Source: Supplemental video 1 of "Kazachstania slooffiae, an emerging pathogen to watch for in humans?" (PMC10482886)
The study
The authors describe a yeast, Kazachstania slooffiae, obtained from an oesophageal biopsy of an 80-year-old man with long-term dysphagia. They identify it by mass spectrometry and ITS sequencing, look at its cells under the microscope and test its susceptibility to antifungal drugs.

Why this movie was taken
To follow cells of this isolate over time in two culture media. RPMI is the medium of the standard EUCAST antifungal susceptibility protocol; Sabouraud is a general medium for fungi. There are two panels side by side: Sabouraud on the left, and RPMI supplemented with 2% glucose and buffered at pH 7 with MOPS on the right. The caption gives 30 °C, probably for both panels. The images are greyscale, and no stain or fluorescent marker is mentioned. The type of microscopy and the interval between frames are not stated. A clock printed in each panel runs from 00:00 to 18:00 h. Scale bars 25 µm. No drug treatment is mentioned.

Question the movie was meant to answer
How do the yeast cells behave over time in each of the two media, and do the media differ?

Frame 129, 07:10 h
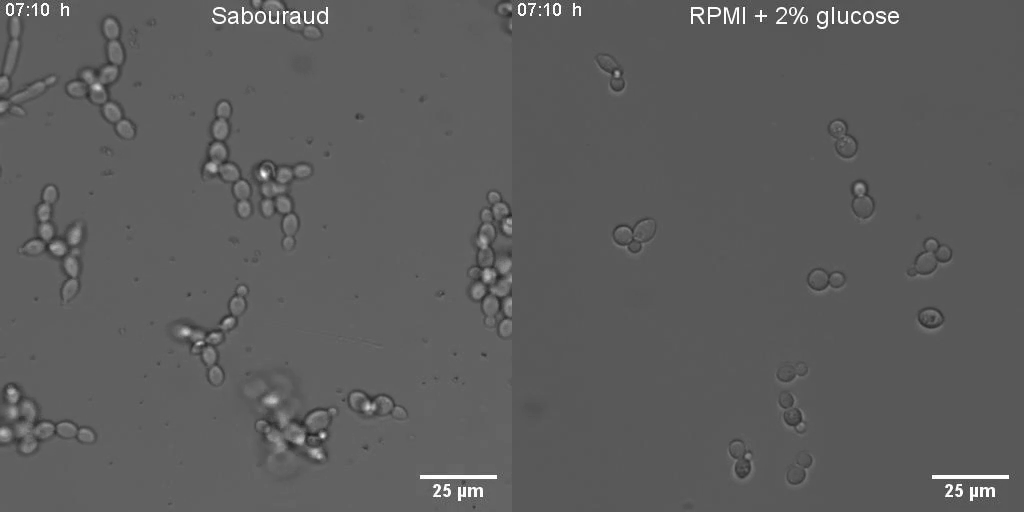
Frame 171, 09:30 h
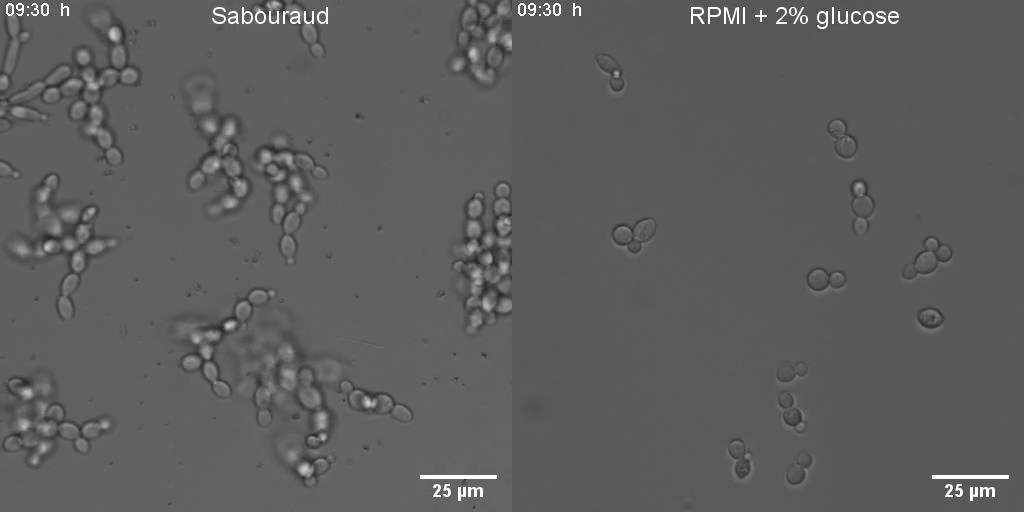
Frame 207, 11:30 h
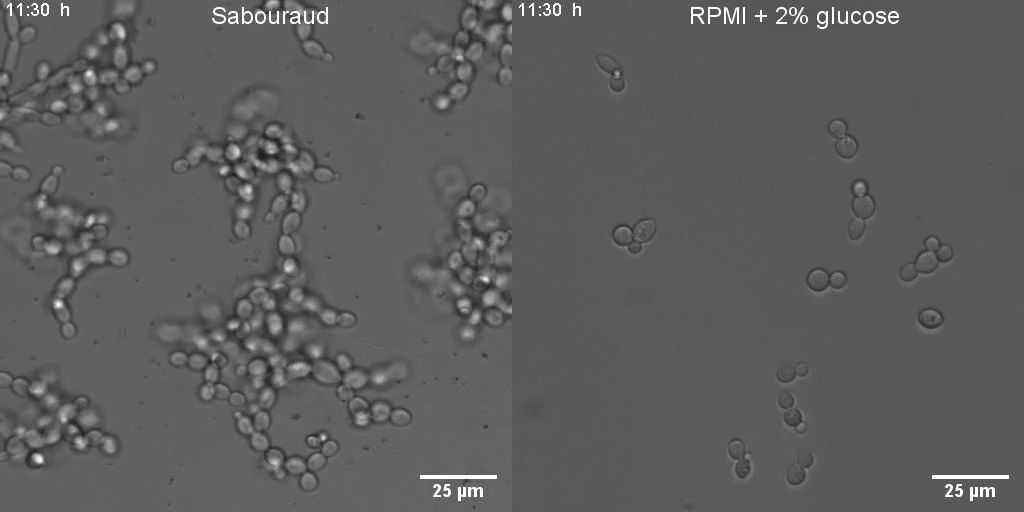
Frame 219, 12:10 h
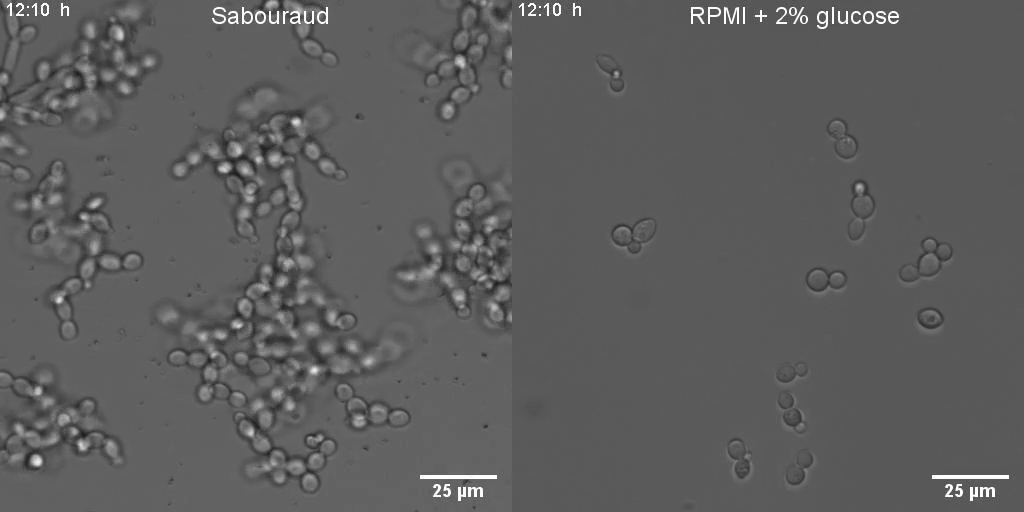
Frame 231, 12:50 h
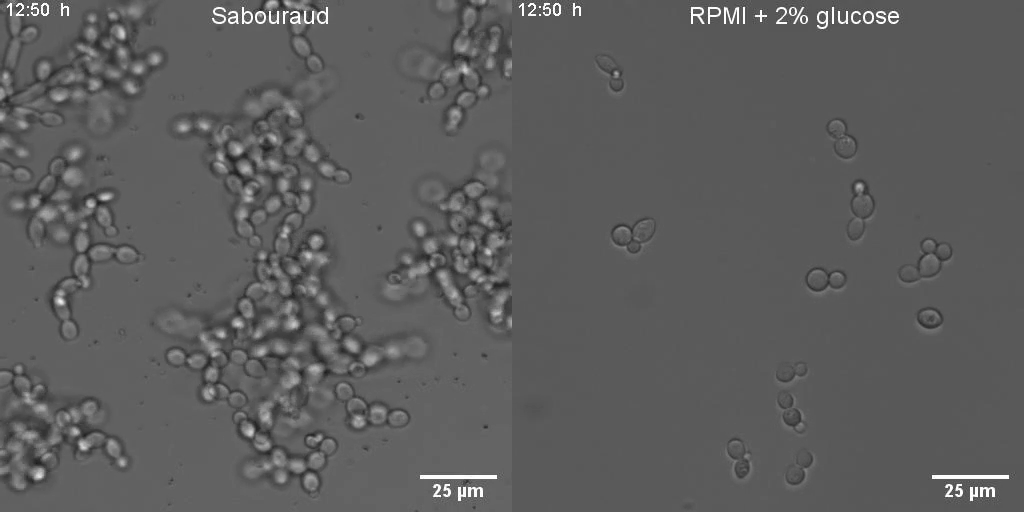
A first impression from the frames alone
The two RPMI mothers that restart appear to make one bud and then pause again, rather than adapting and speeding up. Seen: one mother shows a new bud by about 05:30 and the other by about 07:10-07:30. By 18:00 neither shows a second new bud, and neither late daughter has budded. Sabouraud lineages repeated about every two hours. Inference: if the delay were only slow adaptation to RPMI or neutral pH, later cycles should follow more quickly. A single slow cycle fits better with a shortage (nutrient, vitamin or metal) that lets a cell save up for only one bud. The frames cannot identify what is missing, and the first cycle may simply be unfinished.

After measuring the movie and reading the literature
Yeast in RPMI buds slowly, then mostly stalls
In RPMI, where this yeast was reported not to grow, 2 of 11 cell groups each make a clear new bud about three times more slowly than in Sabouraud; one then stays unbudded for six hours, while the other probably begins a further outgrowth out of focus.

Nothing in this movie tests the cause of poor growth in RPMI, and one of the two restarting groups speaks against the first reader's 'one bud, then pause'.

The authors used the movie to show that their Kazachstania slooffiae isolate does not grow in RPMI. Of 11 groups in that field, 2 make a clear new bud in 18 h: the trio mother at 05:30 and the pair mother at about 07:10. The trio bud grows about 4.2 um2/h, against about 10-11 um2/h for two Sabouraud buds. Three Sabouraud mothers rebud after 2.0-2.3 h.

Did the first cycle finish? In 3 of 3 Sabouraud lineages the bud jerks to a new angle within about 30 min before mother and daughter rebud. The trio bud makes the same jerk at 12:10, near the fitted end of its fast growth at 12.6 h. I infer separation then. No new bud follows for 5.8 h, in a group that lies flat and in focus. This is longer than proportional slowing predicts, but it is one cell group. In the pair the jerk (10:50) and the growth break (13.6 h) disagree, so the marker is imperfect.

The pair is also not clearly paused. From about 12:20 a dark crescent appears beside its bright older bud, and from about 15:20 a separate outline extends past it. It is probably a new bud, of the older daughter or the mother; a tilting cell is the main alternative, and my simple edge measure was too noisy to settle it.

Nor can a single permitted bud be told from a very slow cycle. The trio's second pause about equals its first wait (5.5 h), the pair is followed for less than its first wait, and both are cut off. Other cells swell without rebudding. One older bud is also silent for 5 h in Sabouraud, so silent cells are not specific to RPMI.

A shortage is plausible but untested. RPMI lacks added trace metals, which limit C. albicans in it. In low-metal S. cerevisiae only mothers divide, but repeatedly, so a one-bud quota is not what is known.

The paper reports poor growth but no cell-level timing. What remains new is small: 'did not grow' hides slow residual budding in 2 of 11 groups, with a clean second pause in one.

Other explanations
1. Shortage that lets a mother save for only one bud (first reader), about 25% as the specific cause; untested. For: RPMI has no added trace metals, and Mn, then Zn, then Fe limit C. albicans in it (PMC11537104); both clear restarts are on mothers. Against: P probably makes a further outgrowth; low-metal S. cerevisiae mothers divide repeatedly (PMC3658268), so a one-bud quota is not the known pattern.
2. Slow adaptation that will speed up, about 10%. For: P may start again 5 h or more after its first bud. Against: T does not, and 9 of 11 groups show no clear new bud.
3. First cycle unfinished at 18:00, about 10% for T. Against: pivot at 12:10, growth break at 12.6 h, and a bud of 31.8 um2, the size at which Sabouraud daughters bud (about 28-31 um2). For: no septum or nuclear stain; P shows the pivot can come before growth ends.
4. Hidden buds: about 65% for P; about 10% for T, which lies flat and in focus.
5. P's outline is only the older bud tilting, about 35%. For: P reorients abruptly at frames 193-195 and its bright bud changes at 207-210. Against: the bright spot stays at the neck while a separate outline extends over hours.
6. pH 7, osmotic or light stress: not testable; medium and pH differ together.
7. Inert cells in the inoculum: partly supported, since a bright older bud also fails to bud for 5 h in Sabouraud. This could explain some of the 9 silent groups but not T's stop after a completed bud.

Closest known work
Nearest in kind, opened in passages: PMC3658268 (Avraham 2013). S. cerevisiae shifted from rich to low-zinc, iron or copper medium; only mothers born before the shift divide, each giving a daughter that arrests in G1. Same: restarts on mothers, and new daughters that do not bud. Different: those mothers divide repeatedly, the metal is known, and vacuoles and G1 were assayed; here there are two mothers, and an older daughter in P may itself bud.
PMC11537104 (opened in passages): RPMI/MOPS lacks added trace metals; Mn, Zn and Fe improve C. albicans growth. Bulk culture, other species, no bud timing.
PMC10482886 (opened): source; poor or no growth in RPMI, no single-cell account.
PMC8714217 (opened in passages): EUCAST testing is reported for one K. bovina isolate and, by citation, 31 Kazachstania strains, so failure in RPMI is not general to the genus.
PMC7922399 (opened in passages): K. slooffiae growth in YPD; the search for 'RPMI' returned no passage on it.
PMC12015476 (opened in passages): repeats that susceptibility testing is hard because of poor growth.
Abstracts only, not opened: PMC9820488 (fission yeast divides twice, then arrests, without nitrogen); PMC13712823 (fission yeast stops after two or three divisions without inositol).
Left as new: only the single-cell timing of residual budding of K. slooffiae in RPMI, in two groups.

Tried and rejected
Threshold-and-fill segmentation of all RPMI groups was unreliable out of focus and was replaced by radial outline tracing. Numerical top-edge and flank-intensity measures for P's late outgrowth were noisy; the top-edge measure did not show a steady advance, so the evidence is the montage and kymograph. A fixed budding size of about 40 um2 was dropped: the T and P mothers were about 39-40 um2 when budding, but the middle-pair mother reaches 40 um2 without rebudding. The pivot as a marker was first seen in one Sabouraud lineage and then tested in two more; it held in both. Searches for vitamin or choline needs of the K. telluris complex, and for other yeasts failing in RPMI, found nothing on point.

